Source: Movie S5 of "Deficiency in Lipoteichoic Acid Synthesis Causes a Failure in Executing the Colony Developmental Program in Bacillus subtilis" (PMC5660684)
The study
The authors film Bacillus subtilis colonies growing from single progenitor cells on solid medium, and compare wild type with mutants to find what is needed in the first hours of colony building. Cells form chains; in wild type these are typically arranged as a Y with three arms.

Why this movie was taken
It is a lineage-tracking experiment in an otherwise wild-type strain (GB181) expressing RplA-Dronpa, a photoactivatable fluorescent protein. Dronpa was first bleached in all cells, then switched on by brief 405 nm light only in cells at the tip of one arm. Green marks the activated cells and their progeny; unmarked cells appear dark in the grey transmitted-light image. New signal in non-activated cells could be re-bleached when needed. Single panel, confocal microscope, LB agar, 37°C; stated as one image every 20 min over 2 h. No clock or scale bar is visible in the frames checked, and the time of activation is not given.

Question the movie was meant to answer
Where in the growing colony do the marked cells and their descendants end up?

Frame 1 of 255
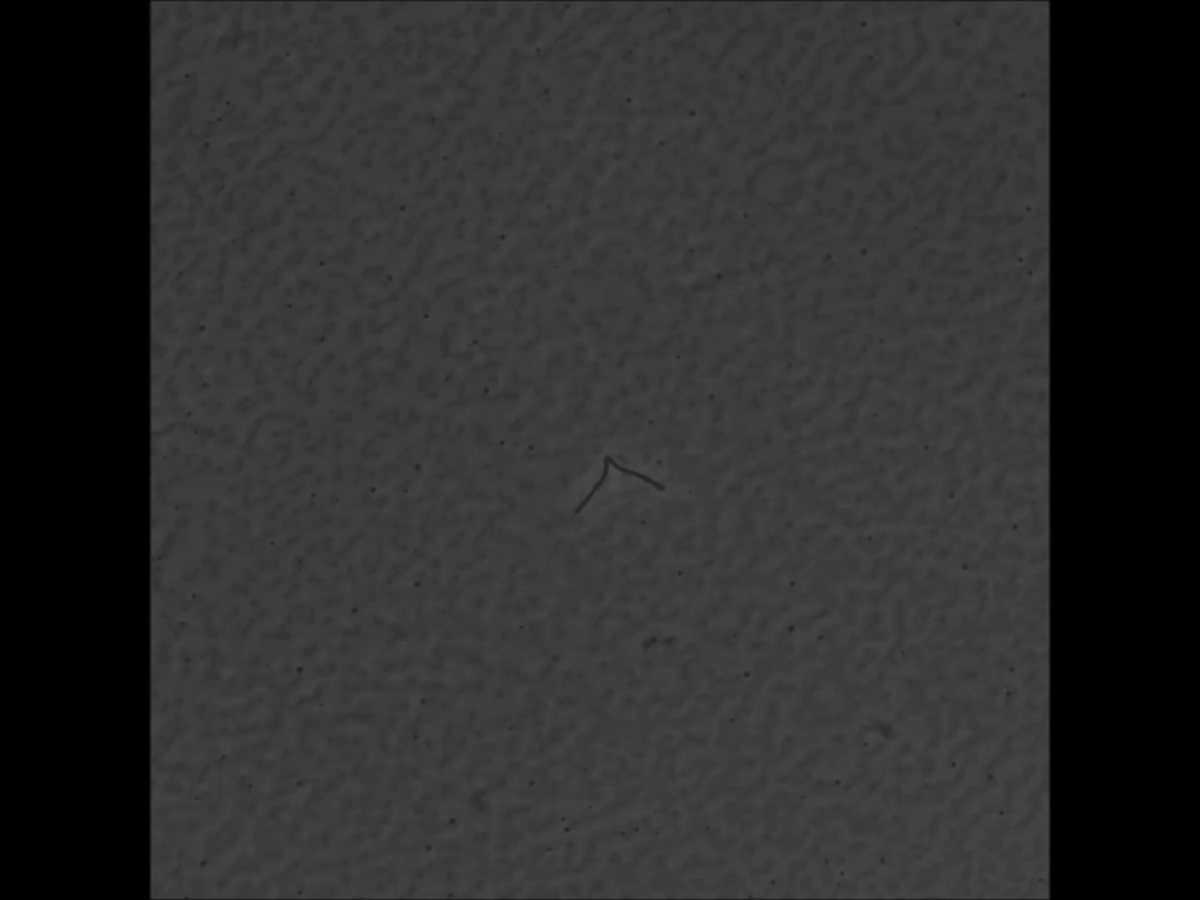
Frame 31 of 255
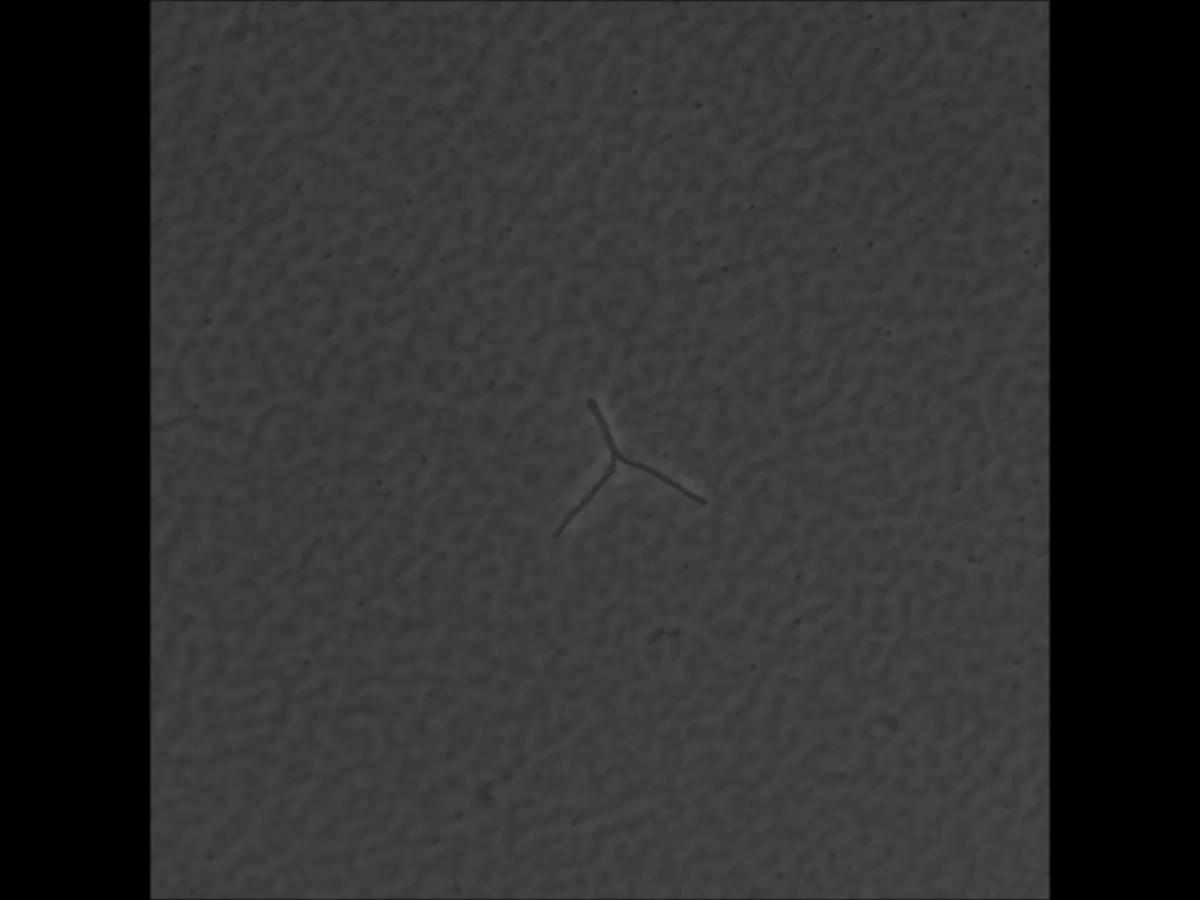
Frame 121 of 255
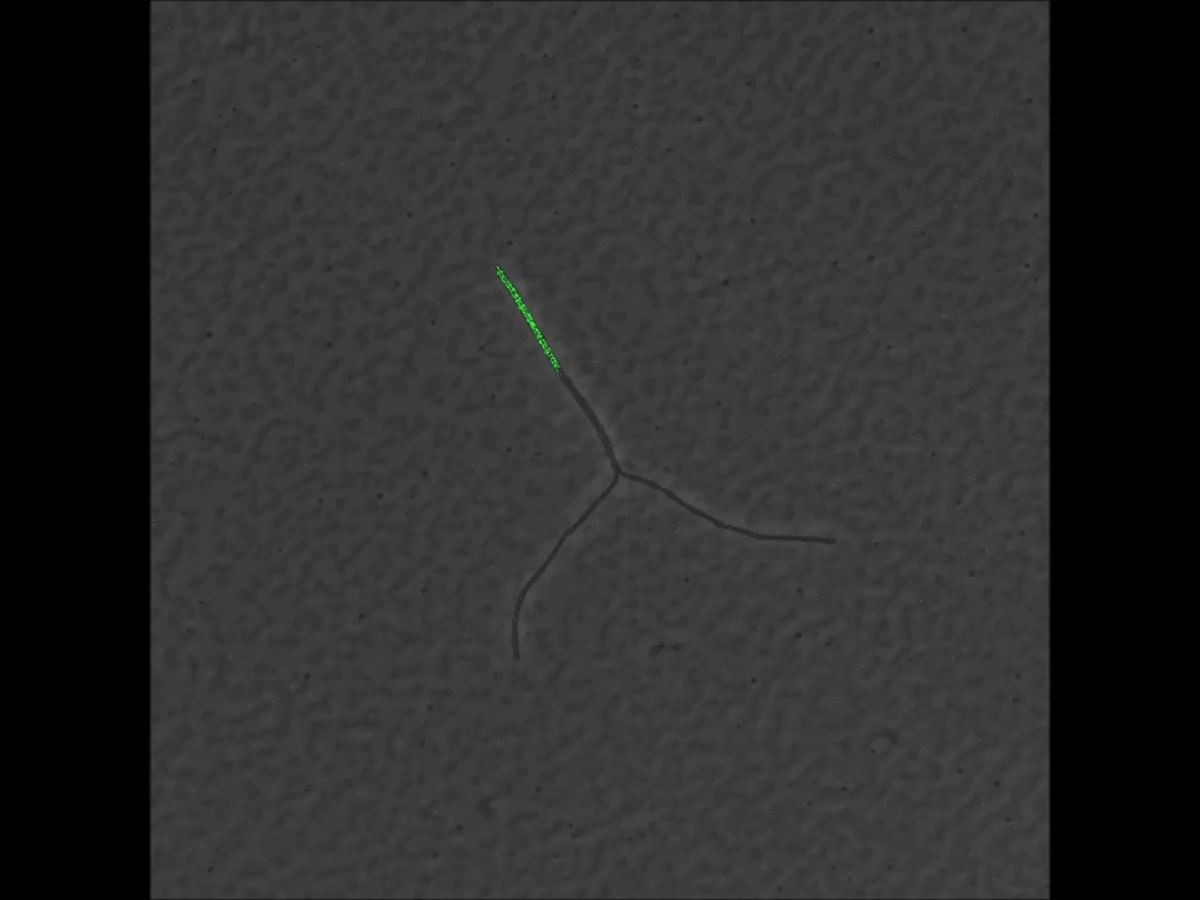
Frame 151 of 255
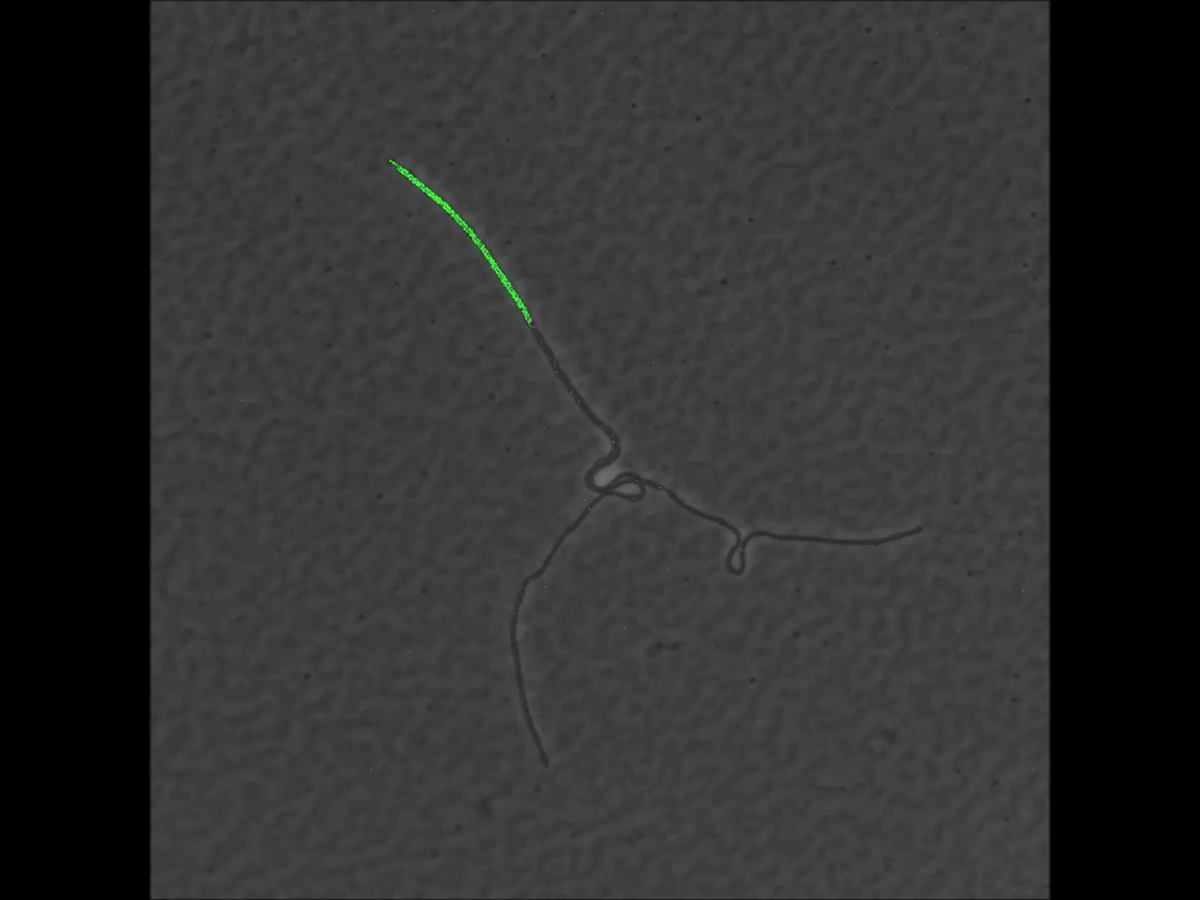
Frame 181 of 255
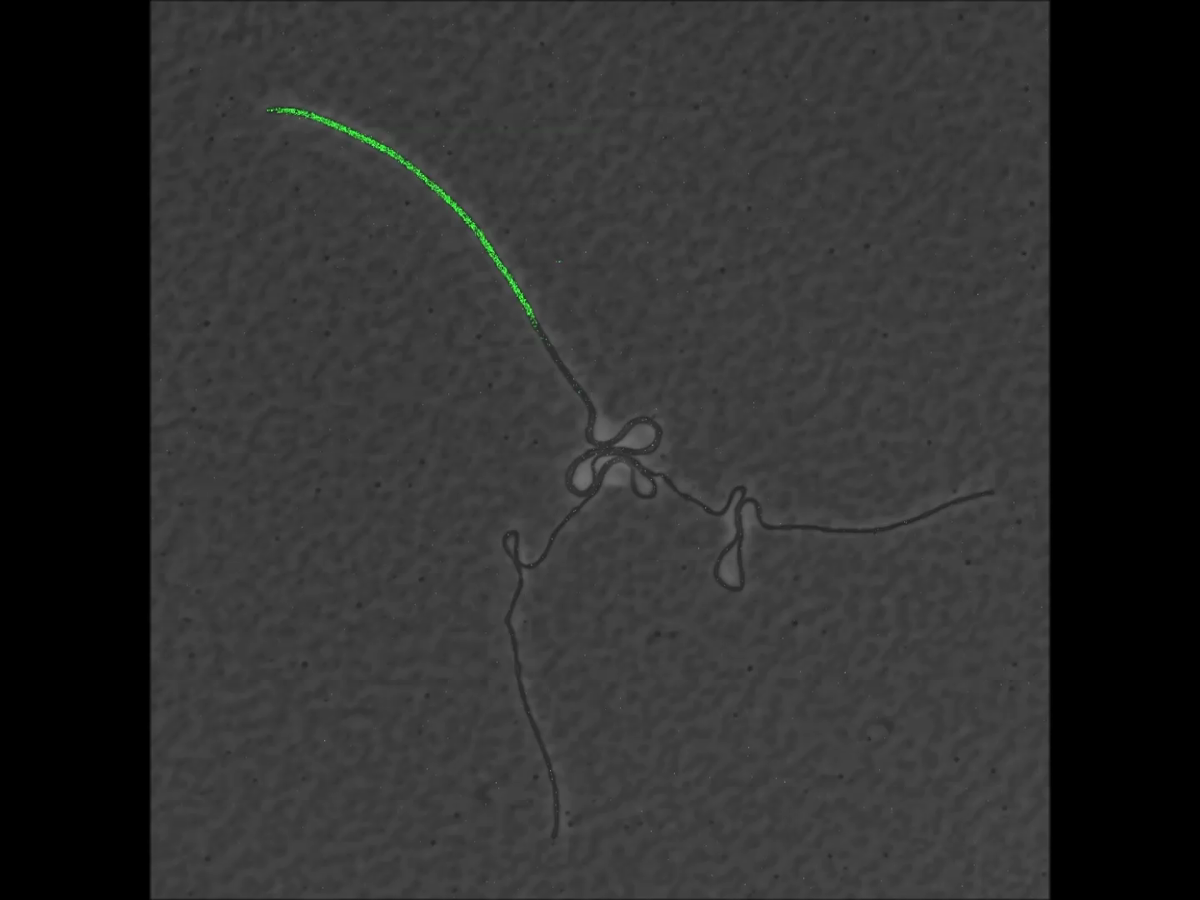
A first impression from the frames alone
All three arms bend with the same handedness, so the clone becomes a pinwheel. Frames: followed outward from the junction, each arm turns the same way, counterclockwise as displayed. At frame 121 both older arms already do this and the marked arm does so slightly. By frames 151 and 181 the marked arm sweeps round strongly, and the older arms keep the same sense apart from their folds and a slight reversal near one tip. Ordinary friction-driven buckling has no preferred side. Three arms agreeing by chance is about 1 in 4, so this is only suggestive. Established: B. subtilis walls twist as they elongate, seen in helical macrofibres, and some Bacillus colonies spread chirally. Inference: elongating chains may rotate about their long axis and roll sideways against the agar, so wall chirality would set the colony's outline within the first few generations. The notes explain the curvature by friction alone.

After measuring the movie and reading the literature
Bacterial colony arms often curve together, like pinwheels
In three filmed Bacillus subtilis colonies of wild-type background, 8 of 9 main arms ended up curving the same way, but still pictures in the same paper include one wild-type colony curving the opposite way and one mixed, so a fixed handedness is not shown.

What could not be tested comes first. The movies carry no mark of axial rotation, no twist mutant and no calibrated orientation, so the cause of the bending is open. The idea of one fixed handedness met contrary evidence in the paper's own figures: the wild-type colony in Fig. 2C looks clockwise in three of three arms, and the Fig. 1 colony is mixed.

The observation itself holds. A Bacillus subtilis cell grows into a chain that breaks to form a Y. There are seven real images. Traced from base to tip, three of three arms turn counterclockwise as displayed at frames 121 and 151, by 4 to 54 degrees. At 181 the marked arm turns 52 and the right arm 34, while the end of the lower arm is -8 and its tip has swung back by 21 degrees. The marked arm is almost straight at 121. The jitter floor is under one degree and mirroring flips the sign.

How the curve forms is the more useful result. The background moves as a block, and once this is removed each arm lies on its earlier track to a median of 0.3 to 0.8 px in nine of nine intervals. The tip turns and the rest follows. In this one colony, that argues against whole arms rolling sideways, as the first reader proposed, and against friction buckling as the source of the smooth outer curve.

The pattern recurs in part. Movie 2 is a clear pinwheel and Movie 6 ends with three of three arms counterclockwise, though one was -36 degrees earlier. Over these three colonies, eight of nine primary arms end counterclockwise: p = 0.04 if arms are independent, 0.25 if colonies are the unit. Tip heading moved counterclockwise in 17 of 18 intervals, two of them near zero. Delta-lytE agrees weakly, three of three; the two delta-ltaS colonies are weak or mixed, including a -7 arm. Fig. S3C agrees by eye.

The safest reading is that arms within a colony often agree. A flipped image or a sense that varies between colonies could each explain Fig. 2C.

The passages read do not mention bending sense, although Figs 3C and 5A show it. The nearest opened work links E. coli colony pinwheels to filamentation and notes right-handed twist in B. subtilis (PMC8561393); B. mycoides forms chiral colonies through leading filaments (PMC3855686). This is a new case of a known kind, at an unusually early stage. Mamou et al. 2016 was not available.

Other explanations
1. Chance agreement of bends: about 20%. For: 3 traced colonies, one opposite and one mixed colony in stills, a -36 deg arm in Movie 6, a late reversal here. Against: 8 of 9 arms, and strong pinwheels in Movie 2.
2. Same-sense turning within a colony, either sense between colonies: about 25% (part of the 65% above). For: Fig. 2C wild type is clockwise in 3 of 3 arms. Against: a mirrored image would look the same; orientation is unknown.
3. Geometry of chain breakage at the junction setting the sense: about 7%. Against: tips keep turning later.
4. Friction-driven buckling of the smooth outer curve: about 4%. It fits the folds near the junction, but outer arms keep to their track (9 of 9 intervals).
5. Drift, field rotation or agar texture: about 4%. Corners move together in the main movie; local texture could still cause single kinks.

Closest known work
Nearest opened: PMC8561393 (mBio 2021, passages). E. coli colony chirality is linked to filamentation; it states that B. subtilis cells twist right-handed and names B. subtilis as a future comparison. Same: wall twist considered as a source of a colony pinwheel. Differs: species, large colonies after days, sector boundaries.
PMC3855686 (PLoS One 2013, passages opened): B. mycoides normally forms chiral colonies and morphology follows the curved path of leading-edge filaments. Same: chaining Bacillus and path-led curvature. Differs: species, mature colonies, response to force.
PMC3445799 (abstract only): B. mycoides filaments turn clockwise or counterclockwise by strain.
PMC6533293 (abstract only): friction-driven buckling in chaining B. subtilis, no handedness in the part seen.
Left as new: same-sense, track-following turning of founder arms in the first hours of a B. subtilis colony. Mamou et al. 2016, which first described the Y stage, was not found by search and not read.

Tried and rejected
Drift and field rotation in the main movie (corner windows agree). Sideways sweeping or buckling of the outer arm (9 of 9 intervals follow the track). Fitting noise and sign error (jitter and mirror controls). A universal counterclockwise rule: not supported, because of Fig. 2C wild type (3 of 3 clockwise), Fig. 1 (mixed), the -36 deg arm in Movie 6 at frame 91, the -8 deg lower arm here at 181 and the -7 deg arm in Movie 7. A first drift script failed and gave no data. Figure panels were scored by eye, not traced; the delta-yfnI and delta-yqgS 4.5 h panels in Fig. S3C look nearly alike and were counted once.

